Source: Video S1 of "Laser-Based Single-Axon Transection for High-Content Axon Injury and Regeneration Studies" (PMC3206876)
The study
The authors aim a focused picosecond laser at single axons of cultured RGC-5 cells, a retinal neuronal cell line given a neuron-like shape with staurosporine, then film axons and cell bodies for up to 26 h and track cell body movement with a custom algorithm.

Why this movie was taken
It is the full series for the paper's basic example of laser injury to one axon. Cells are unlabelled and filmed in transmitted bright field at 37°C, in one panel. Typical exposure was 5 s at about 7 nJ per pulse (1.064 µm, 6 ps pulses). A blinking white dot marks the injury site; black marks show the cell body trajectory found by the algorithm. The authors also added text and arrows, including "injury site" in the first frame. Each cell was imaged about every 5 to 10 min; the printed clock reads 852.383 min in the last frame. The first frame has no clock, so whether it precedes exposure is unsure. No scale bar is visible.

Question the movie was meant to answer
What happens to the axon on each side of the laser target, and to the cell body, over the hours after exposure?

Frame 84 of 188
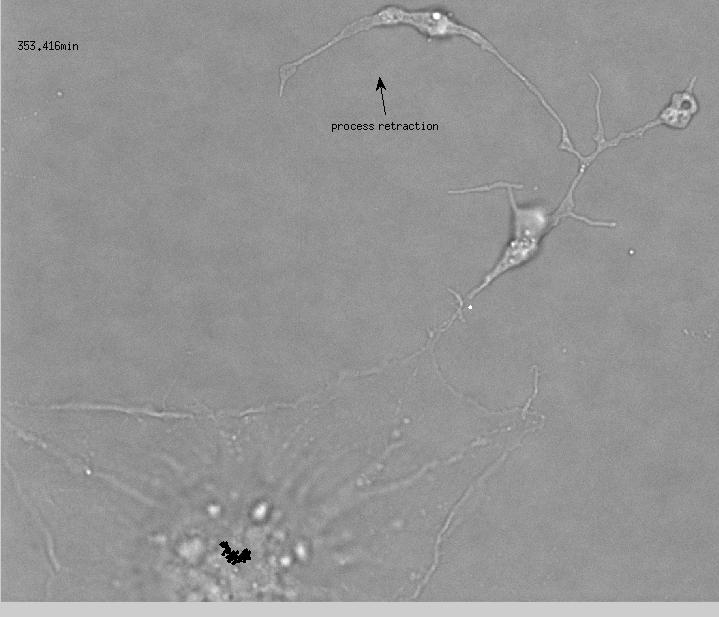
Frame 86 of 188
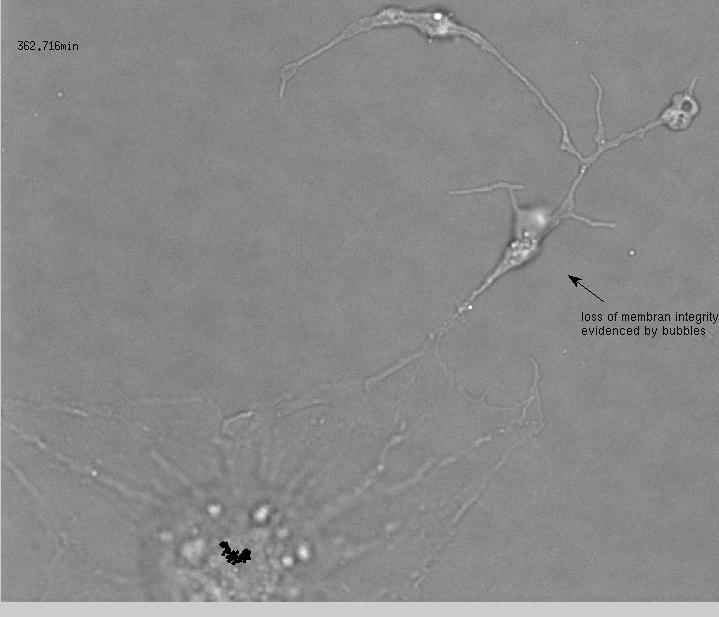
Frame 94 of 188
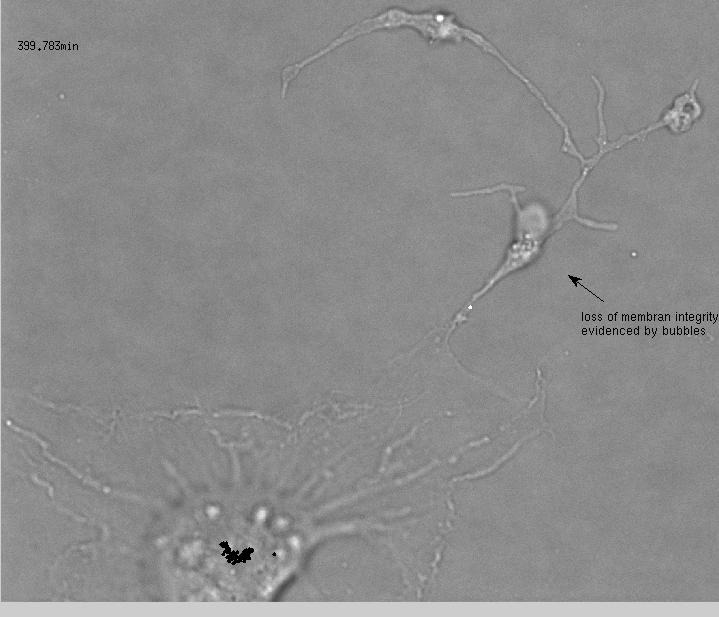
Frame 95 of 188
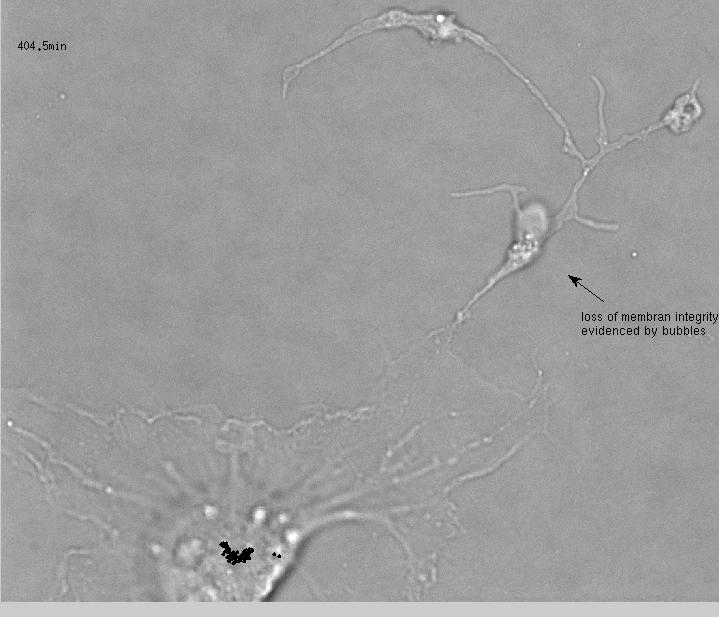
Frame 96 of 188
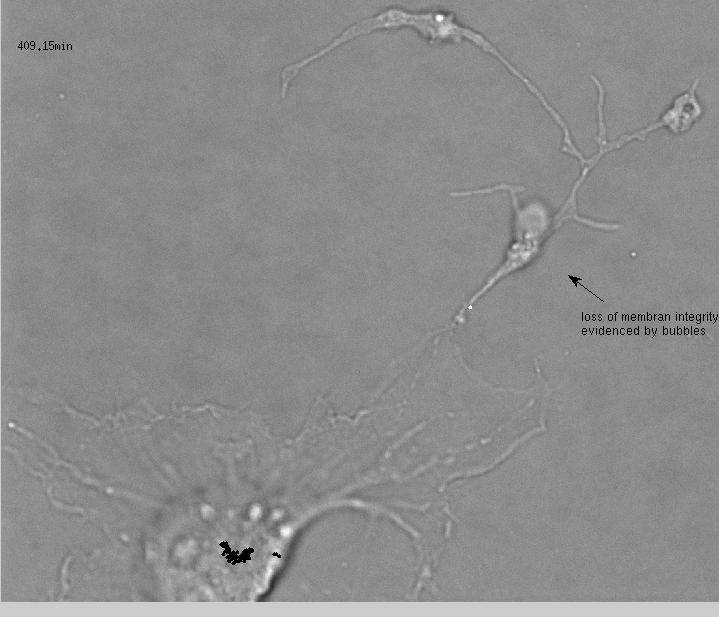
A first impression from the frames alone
Possible second, delayed disconnection at about 6 h, just before the soma contracts. Seen: the process stays traceable past the mark for hours. Between about 363 and 380 min its thicker segment toward the large cell fades. From about 390 to 400 min the flat, ruffling cell contracts on one flank, and the cut-end knob starts sliding toward it. Inference: exposure may only have damaged the axon, with a later secondary failure as the event the soma responds to. The soma's delay would then be short after real disconnection rather than long after the laser. The reverse order, with early contraction emptying the process, is also possible, as is chance in one cell.

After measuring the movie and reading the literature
No second axon break seen before cell contracts
In the one cell filmed here, the bright strip that fades just before the injured cell contracts looks like a flickering edge of the cell's thin skirt rather than a breaking axon, and a thin link past the laser mark is still visible as the cell contracts, after a delay close to the six hours the paper already describes.

The first reader proposed that the laser only damaged this axon, that the remaining link failed at about 6 h, and that the soma contracted in response. Testing that needs dye continuity across the mark, sham cells and many cells; none is available, so what follows is one cell in bright field.

The contraction is real. A concave edge enters the field at frame 92 and a dark flank follows at frame 93, about 390-395 min. The knob at the cut end moves toward the large cell by frame 107. A thin link can be followed past the mark for hours.

The key step, a thick part of the axon fading at 363-380 min, is not what it seems. The fading structure is a short bright rod on the free edge of the cell's thin lamella. It brightened in frames 85-88 and returned to its earlier level (1.9 to 1.2 ridge units; 1.1-1.4 in frames 61-74). Other rods come and go on that edge, although this flash is the strongest in its stretch for the preceding two hours. I infer membrane ruffling. The mean strength of the link does not fall across the fade and the start of contraction (2.63, 2.68, 2.68). Its weakest point dips in frames 90-92 but stays within its earlier range. The large cell is cut off by the image border, so contraction may have begun unseen.

The paper offers a simpler account. It shows this same cell with a ~1 µm gap at 20 min (Fig. 2C) and describes roughly 6 h of latency before sustained migration. In S4 the gap is plain at 21 min and the soma still waits almost 500 min. In S2 the flank contracts sooner, at about 72-81 min, with the process already separated, so delay varies. A delay near 6 h needs no second break, but bright field cannot show when cytoplasm was cut.

One weak lead came from looking for repeats. In S4 a thread crosses the old gap for hours and fades at frames 110-112, close to when the soma leaves. Measured onset is soma 107, lower thread 111, upper thread 119, so the thread is not shown to come first; the distal arm fades too, and it is 1 cell. The paper does not mention this thread. Delayed disconnection is itself a known idea in brain trauma.

Verdict: contraction and knob movement confirmed in 1 of 1 cell; second disconnection in S1 not supported, and the sequence seen in 0 of 4 other movies, two of them viewed only coarsely.

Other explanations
(b) and (c) are compatible with the best explanation, so the numbers do not sum to 1.
(a) A delayed second disconnection at 363-380 min triggers contraction. For: the rod's fade precedes the visible flank by about 3-4 frames; brief dip of the link minimum in frames 90-92. Against: the rod was new, not long-standing; link mean unchanged; link still visible in frames 93-97. About 0.07.
(b) Reverse order: contraction begins outside the field and alters edge ruffling and pulls the knob. For: soma cut by the frame; lower lamella edge already remodelling in frames 89-92. Against: nothing ties the ruffle change to contraction. About 0.3.
(c) Complete transection by 20 min (the authors' reading), the later link being surviving or regrown filaments plus the isolated stump spreading past the mark. For: Fig. 2C; the stretch past the mark brightens in frames 31-60 and falls back. Against: faint filaments near the mark in frames 11-13. About 0.6.
(d) Late loss of residual contact ends the latency in some cells. For: S4 coincidence. Against: not seen in S1 or S2; in S4 the soma crosses threshold before the thread does, and the distal arm fades too. About 0.05.
(e) Focus or brightness artefact. Against: blank control flat, nearby arc and knob stay visible. Under 0.05.

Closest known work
Nearest, PMC3206876 (opened; source): same cell and assay; reports early transection and about 6 h latency before the late soma response. Differs: no second disconnection and no S4 thread reported. PMC7778615 (opened, passages): review of traumatic axonal injury; partial damage leads to secondary axotomy, with swellings progressing to disconnection over 12 h. Same idea of delayed disconnection; differs in injury type and has no soma migration in the passages read. PMC8706492 (opened, passages): review separating primary from secondary axotomy; same concept, no soma-contraction timing in the passages read. PMC5779230 and PMC10477226 (not opened; abstract openings from search only): in-vitro laser axotomy on other questions. The source's reference 30 (Wu et al.) was not found in one search. What is left as new: nothing for S1; for S4 only an unreported coincidence in one cell.

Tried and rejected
First adaptive-path script failed on a library argument and was rerun as a check. Fixed-line kymograph is contaminated by the blinking dot and moving structures, so adaptive routing was added. The minimum-ridge test has a forced endpoint near (428,333) that lies off the process in early frames, so low values there in frames 13-35 were not read as a gap. Knob tracking before frame 86 and after 107 jumps between features and was not used. The authors' dots are unreliable for onset here (soma cut by the border, jump at frame 94), and my dot extraction in S3 and S4 picked up false positions. S4 automated onsets are reported as they came out (soma 107, lower thread 111, upper thread 119, distal arm 199), though noise delays the last two. In S2 an uncut process also thins before contraction, so S2 is an imperfect comparator. No sham or unexposed control movie is supplied.

